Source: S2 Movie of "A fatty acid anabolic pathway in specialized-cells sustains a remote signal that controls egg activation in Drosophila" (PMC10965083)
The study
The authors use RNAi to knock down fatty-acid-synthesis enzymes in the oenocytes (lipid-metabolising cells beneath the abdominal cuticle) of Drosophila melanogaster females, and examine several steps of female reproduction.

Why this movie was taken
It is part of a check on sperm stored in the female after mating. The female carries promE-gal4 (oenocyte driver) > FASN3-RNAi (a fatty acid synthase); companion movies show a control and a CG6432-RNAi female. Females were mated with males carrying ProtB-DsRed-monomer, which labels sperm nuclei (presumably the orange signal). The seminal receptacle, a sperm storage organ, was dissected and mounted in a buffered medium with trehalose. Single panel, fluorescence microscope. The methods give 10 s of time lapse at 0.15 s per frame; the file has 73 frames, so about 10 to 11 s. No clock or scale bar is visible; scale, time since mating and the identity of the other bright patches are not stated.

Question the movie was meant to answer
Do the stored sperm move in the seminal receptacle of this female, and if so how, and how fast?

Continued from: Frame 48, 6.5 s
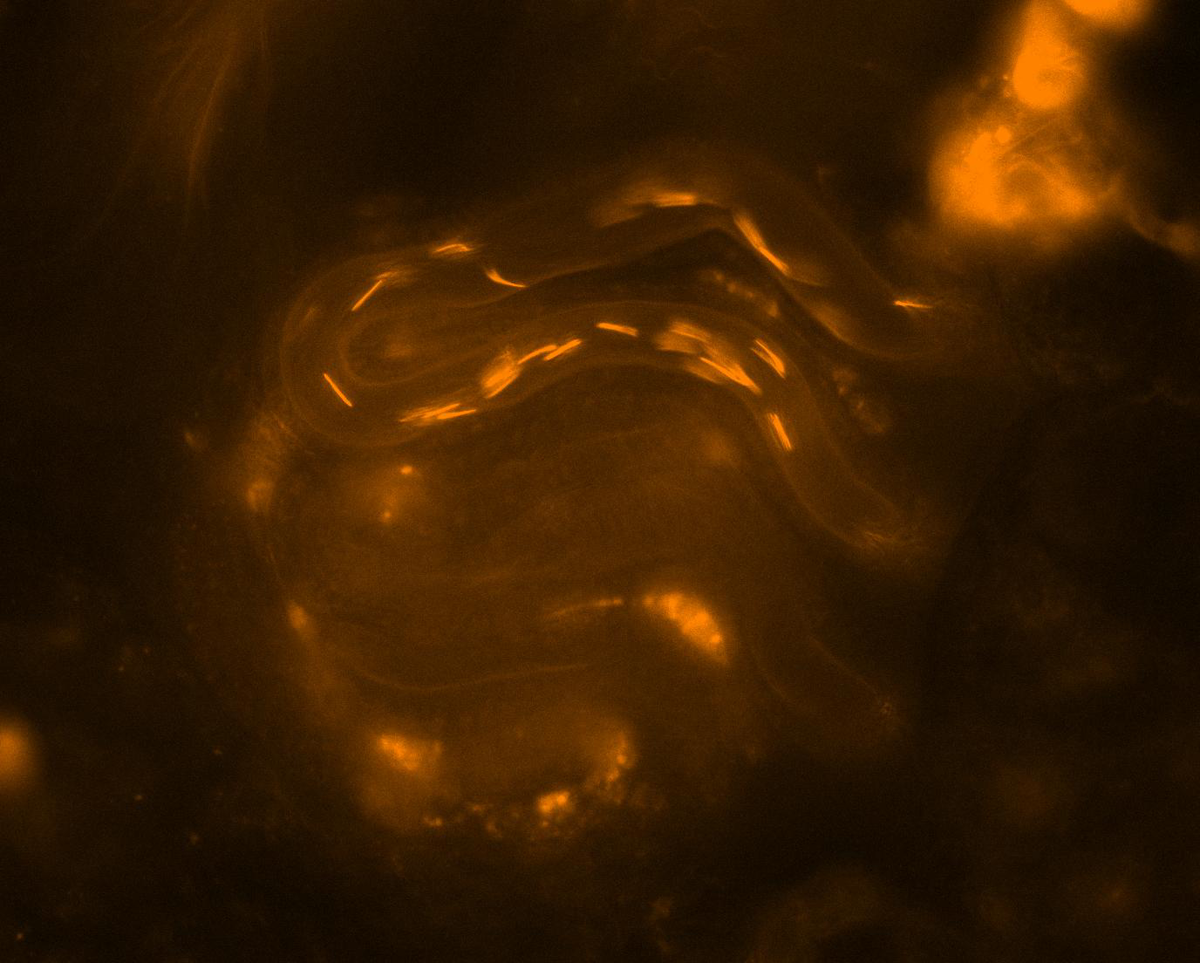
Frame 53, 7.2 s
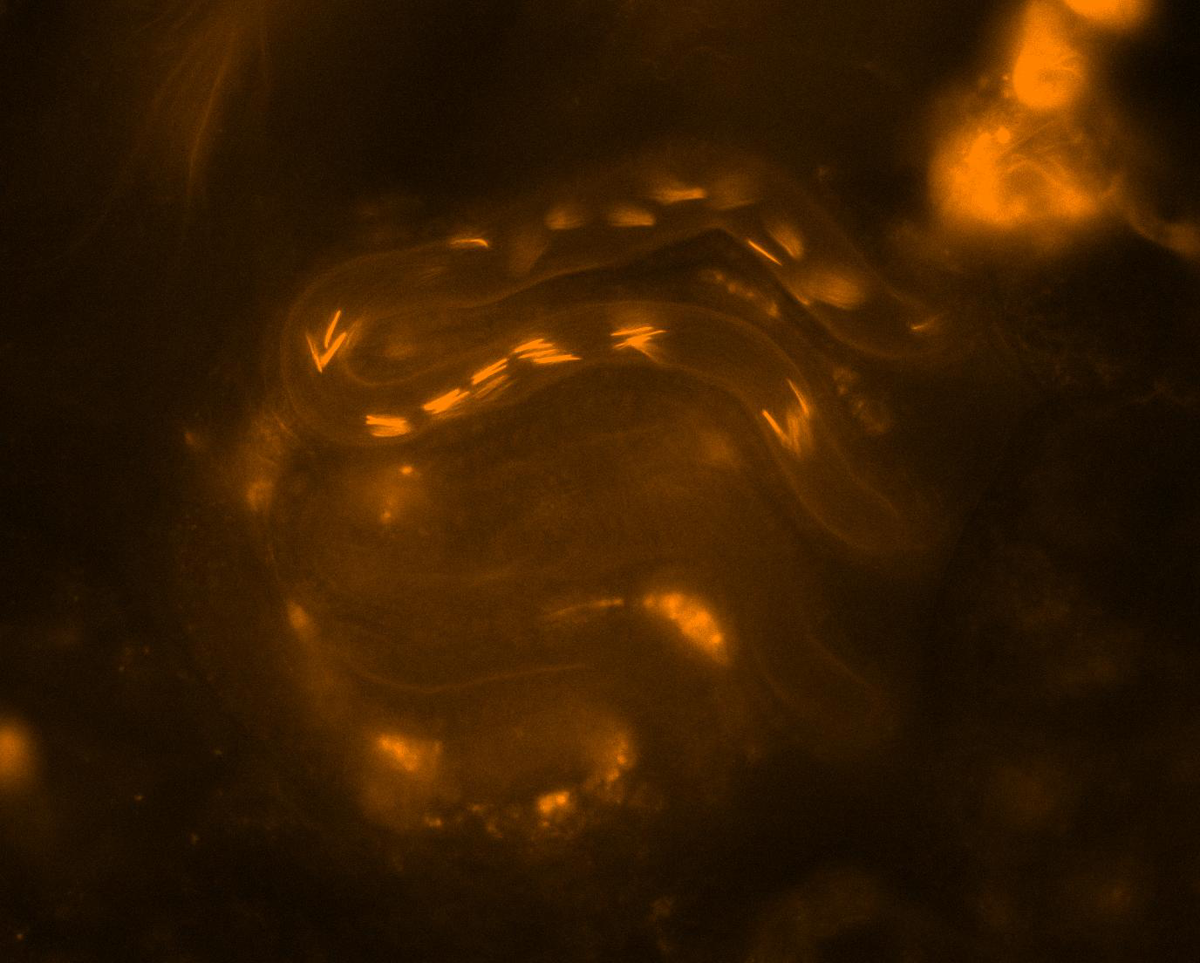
The stored sperm now meet head-on at two places, so each cell's own flagellum, rather than luminal flow, best explains their direction. The crowd on the lower limb keeps withdrawing toward the hairpin: its trailing edge shifts two to three head lengths in 0.6 s (about 40–50 µm/s on the 10 µm assumption), stretching into a file of overlapping heads. One head behind it does the opposite, advancing about two lengths toward the far fold. Another emerges from the fold at 6.8 s, and they probably meet at 7.1 s and splay into the V seen at 7.2 s.

At the hairpin, heads from the upper shoulder descend as others reach the lower shoulder, and a second V forms at the apex.

The upper limb carries both directions: at the curve one head still backs away, more than two lengths from 6.8 to 7.2 s (about 55 µm/s), while far-end heads edge toward the hairpin to meet it, blurred heads refill the empty stretch near the bend, and an outer-wall head barely moves. Direction is therefore switching locally within seconds, although identities in dense files remain uncertain.

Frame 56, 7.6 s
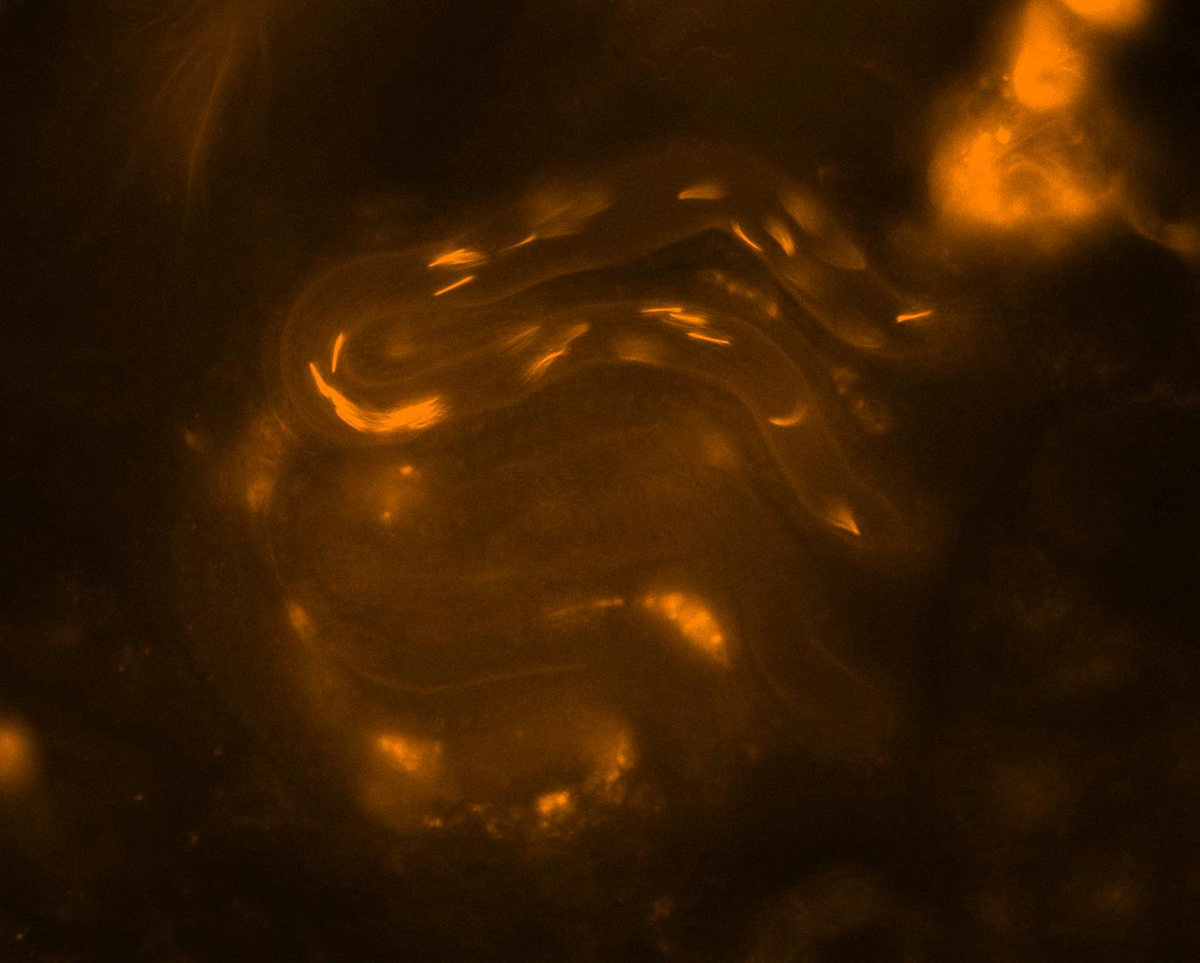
The reversal now runs through the hairpin: sperm round the apex from the lower limb and leave along the upper limb, opposite to their direction early in the movie. The apex V opens, and heads from it reach the upper shoulder as a pair, moving about 3.5 head lengths in 0.4 s (70–85 µm/s on the 10 µm assumption, if identities hold). Behind them the lower-limb crowd compresses into a continuous arc along the outer wall. One outer-wall apex head instead slips back half a length, so that turn remains contested.

In the upper limb, the leavers bunch beside an outer-wall head that barely moves, while a head farther along also holds its place; probably neighbouring tails snag them.

Near the far fold, the V resolves and both heads appear to head for the hairpin, so the opposing sperm there probably yielded. New heads emerge from the fold behind; one advances about a length, while another lies curled across the lumen.

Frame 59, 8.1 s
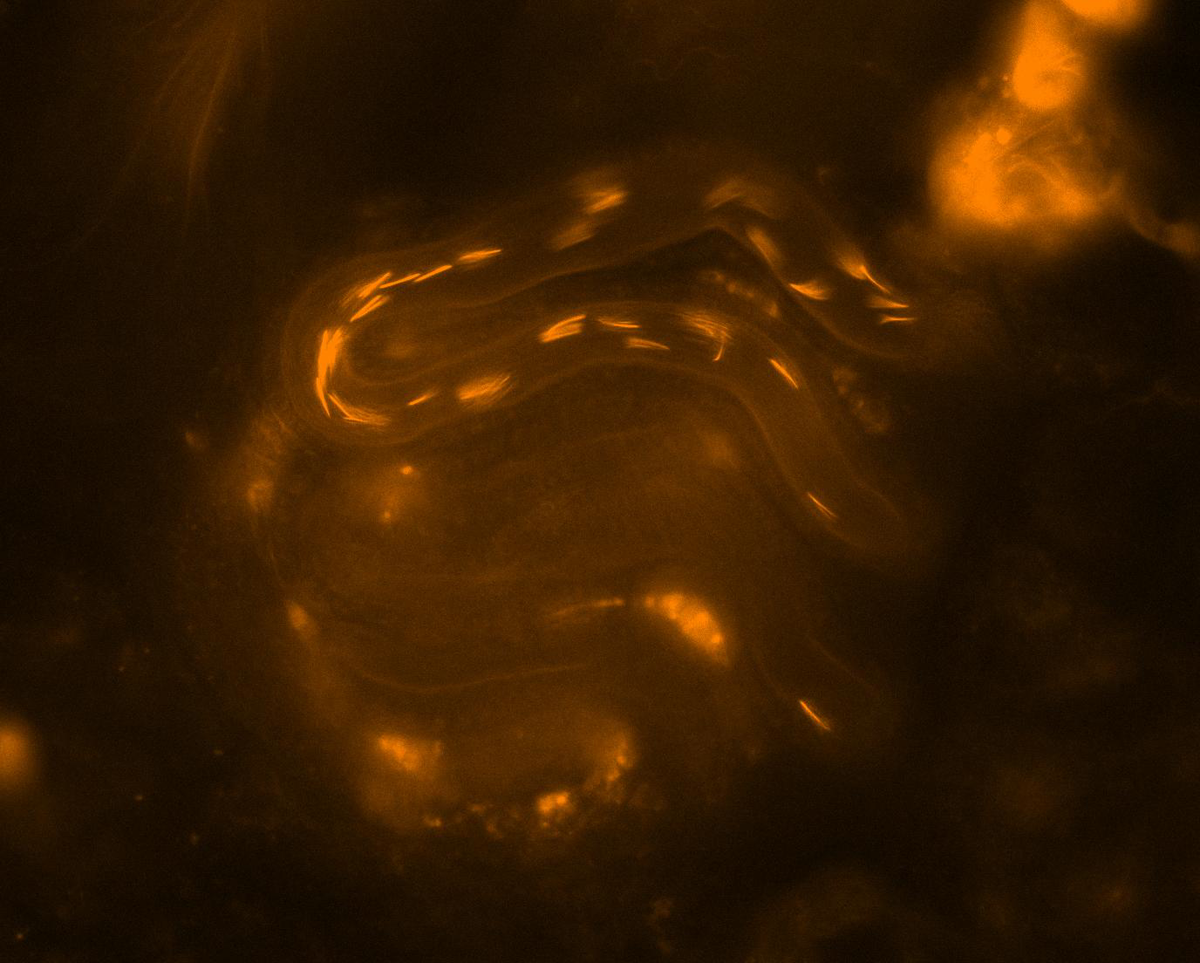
The reversed stream is now established through the whole hairpin: the jam on the outer wall at the apex unpacks, and its sperm leave along the upper limb in single file. By 8.1 s this file trails the earlier leavers, which spread into a looser, blurred group; the opposing apex head has been overtaken or lost.

Sperm from the far fold feed the reversal. The curled head there at 7.6 s straightens and advances about four head lengths toward the hairpin by 8.1 s; a second follows similarly, and a third emerges more slowly, near 60 µm/s on the 10 µm assumption. If matched correctly, the first two reach 90–100 µm/s, the fastest so far, perhaps because this stretch is uncrowded, although the slower third shows that sperm also differ among themselves. They pass inner-wall heads that barely move or slip back, then splay into a star, so swimming is still cell by cell rather than bulk flow.

In the formerly empty loop, a head emerges from the turn at 7.9 s and advances a length. It may be the curled head that vanished there, returning, but its identity is unproven.

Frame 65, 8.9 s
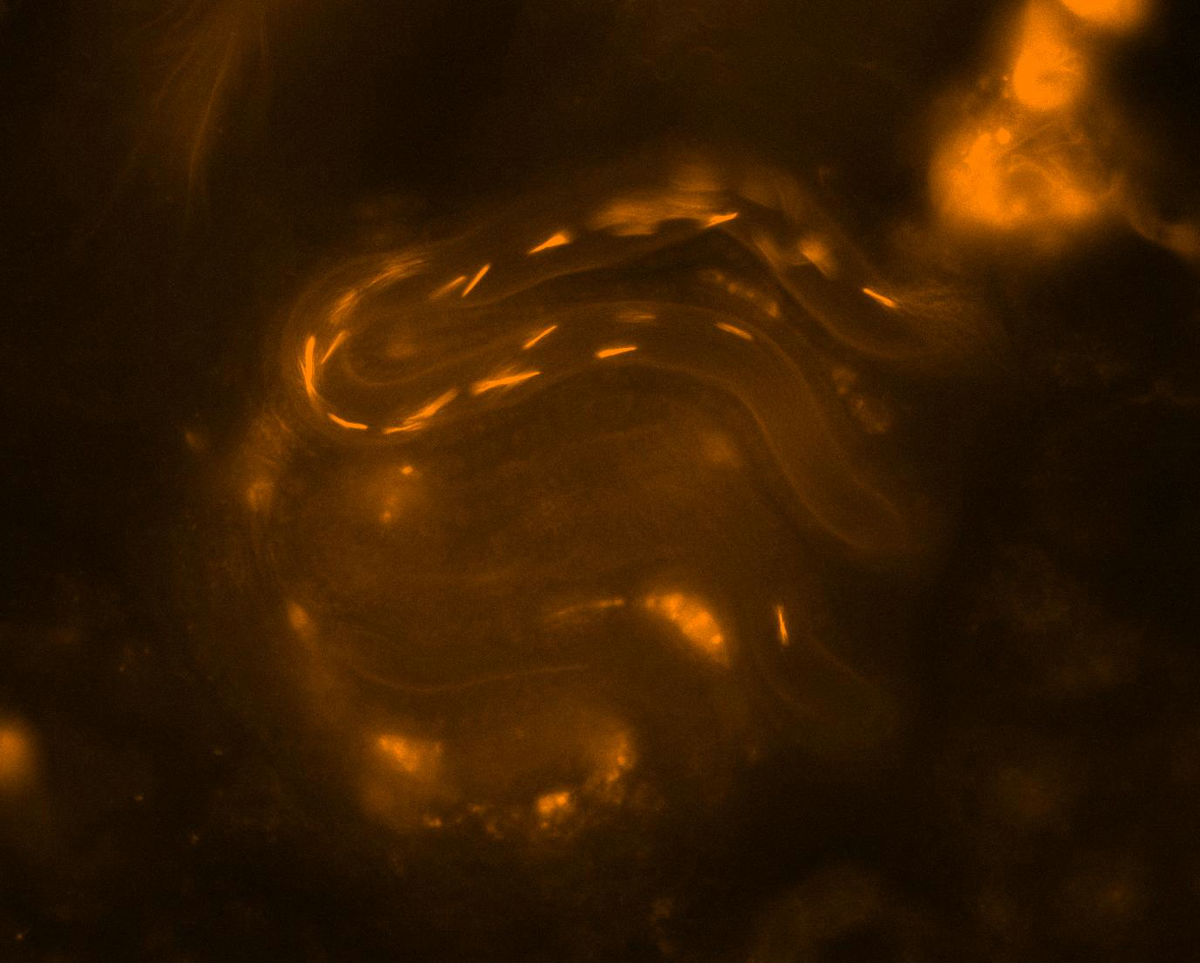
The reversed stream keeps draining the lower limb through the hairpin, so coordinated swimming is now carrying sperm from the far fold into the upper limb. The file leaving the apex spreads along the upper limb, its front advancing over four head lengths by about 8.7 s (near 80 µm/s on the 10 µm assumption, if matching holds), then bunches into a smear behind the earlier leavers where that limb curves. Beyond the curve a few heads edge the opposite way, toward the hairpin, so the bunch probably forms where opposing sperm meet. At the lower limb's crest, crossed heads realign and file out, though one still hooks across the lumen at 8.8 s.

In the sparse loop an isolated head covers over four lengths from 8.1 to 8.5 s, about 100–110 µm/s, then blurs across the lumen at 8.6 s; from 8.8 s a head moves back toward the turn, most simply the same sperm reversing. An equally isolated straggler from the far fold, tracked for about 4.5 lengths to the crest, makes only about 55 µm/s. Crowding therefore cannot be the only brake; sperm also differ in speed. Motility in this FASN3-knockdown female remains vigorous, but equivalence to control is untested here.

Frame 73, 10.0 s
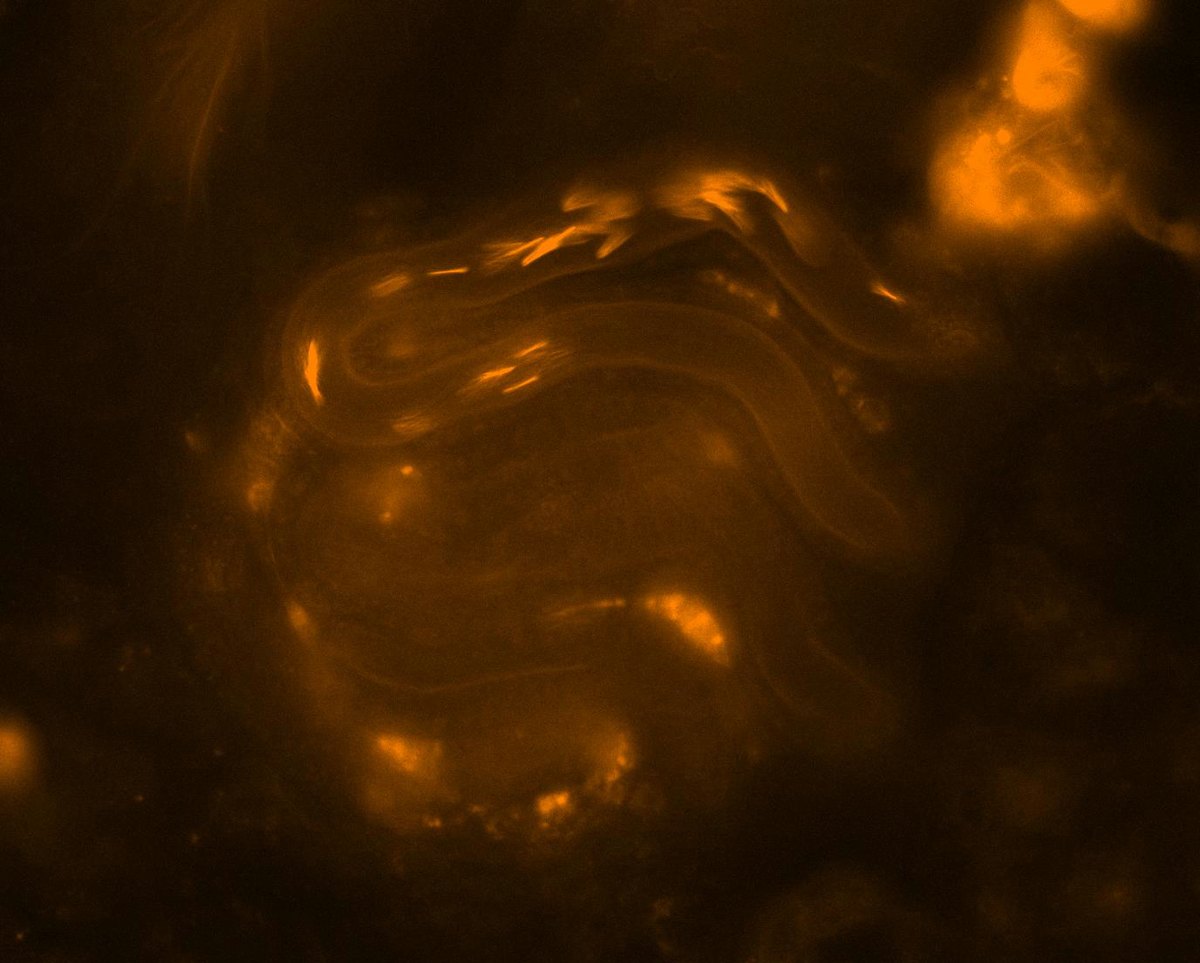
The reversed stream nearly empties the lower limb and loads the upper one, so within about ten seconds self-propelled sperm have redistributed along the receptacle. The last heads near the far fold withdraw about five head lengths by 10.0 s (near 45 µm/s on the 10 µm assumption). One of them hooks at 9.3–9.4 s, hardly advances, then straightens and rejoins the others. The dense file at the lower shoulder slides onto the apex's outer wall and followers leave along the upper limb, but heads pile up where that limb curves, crossing into a star at 9.9 s and broad fans at 10.0 s. Some heads from beyond the curve join the pile from the other side, so opposing sperm, as well as curvature and entangled tails, probably hold it there. Few now lie beyond it.

In the sparse loop, the isolated head moves back to the turn at roughly 80–95 µm/s, shrinks to a spot at 9.3 s and disappears, fitting a sperm tilting out of the focal plane.

Stored sperm in this FASN3-knockdown female thus swim vigorously, in both directions, mostly at 30–100 µm/s.

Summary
The seminal receptacle stores sperm in a long, folded, fluid-filled tubule. Each sperm moves its thin head along this lumen, almost certainly by beating an unlabelled tail nearly 2 mm long (known length), so many tails must overlap in the tubule. ProtB-DsRed shows only the heads; in other work nearly all sperm tracked in the uterus and receptacle shortly after mating moved tail first (PMC3098850), so these heads may often trail. From 0 to about 2.2 s most heads streamed around the hairpin from the upper limb into the lower, in groups that jammed and released. From about 2.2 to 3 s the upper limb stalled and reversed, while the lower limb kept running forward until nearly 5 s, so sperm left the hairpin both ways and it thinned to about a third of its head signal. From 5 to 6.5 s the lower limb reversed too. Opposing sperm passed or met at the apex and near the fold (6.1–7.2 s). From 7.6 s the reversed stream ran through the hairpin, and by 10.0 s it had largely emptied the lower limb and piled sperm in the upper, where others arrived from the far end. The wall stayed still, so visible contraction did not move the sperm. Flow in a still-walled tube cannot diverge from one bend, so self-propulsion must drive much of this traffic, though local flow dragged by beating tails remains possible.

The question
Yes, the stored sperm move in this FASN3-knockdown female. Heads are redistributed between 0.0, 4.4, 7.2 and 10.0 s inside a fixed tubule. They advance along the lumen, lash sideways, stall and travel in both directions; two-way traffic is clear from about 2.8 s, and one isolated head visibly turns back at 5.7–6.2 s.

Speed is answered only partly. Most tracks gave 30–100 µm/s, with typical group motion near 50 µm/s, but this assumes a 10 µm head, and dense groups can be mismatched at 0.15 s per frame. Isolated heads are safer (about 55 µm/s for one straggler at 7.8–8.9 s, about 105 µm/s for the lone loop head at 8.1–8.5 s). In the companion control movie, sperm also swim both ways at broadly overlapping speeds, so no motility loss is evident, but one female each cannot show equality. Nor can the movie show whether these sperm can be released and fertilize, because it is dissected tissue.

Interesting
1. Net traffic reversed within seconds, first in the upper limb (2.2–3 s), then in the lower (5–6.5 s), then through the hairpin (7.6 s). Neighbouring tails may entrain one another, or many sperm may switch between tail-first and head-first swimming. I am sure of the reversal, but not of its cause. Label tails and heads in different colours, add passive beads, and image faster.

2. The fastest sperm were in sparse stretches (about 90–105 µm/s at 7.6–8.5 s), and jams formed at bends, in crowds and where opposing streams met (3.1, 10.0 s). Crowding and curvature may limit transport, but an equally isolated straggler made only about 55 µm/s, so sperm differ too. Confidence is moderate to low, because few tracks are secure. Mix a few differently labelled sperm into stores of varied density and track them.

3. Some heads curled into hooks or a C, then straightened (5.7, 6.2, 9.3 s); at 5.7 s the curl came just as a lone sperm crossed the lumen and turned back. The compact nucleus may flex under flagellar force during turning. Confidence is low to moderate, because tilt, overlap or exposure blur can mimic bending. Fast three-dimensional imaging of single heads, with the tail base labelled, would test this.

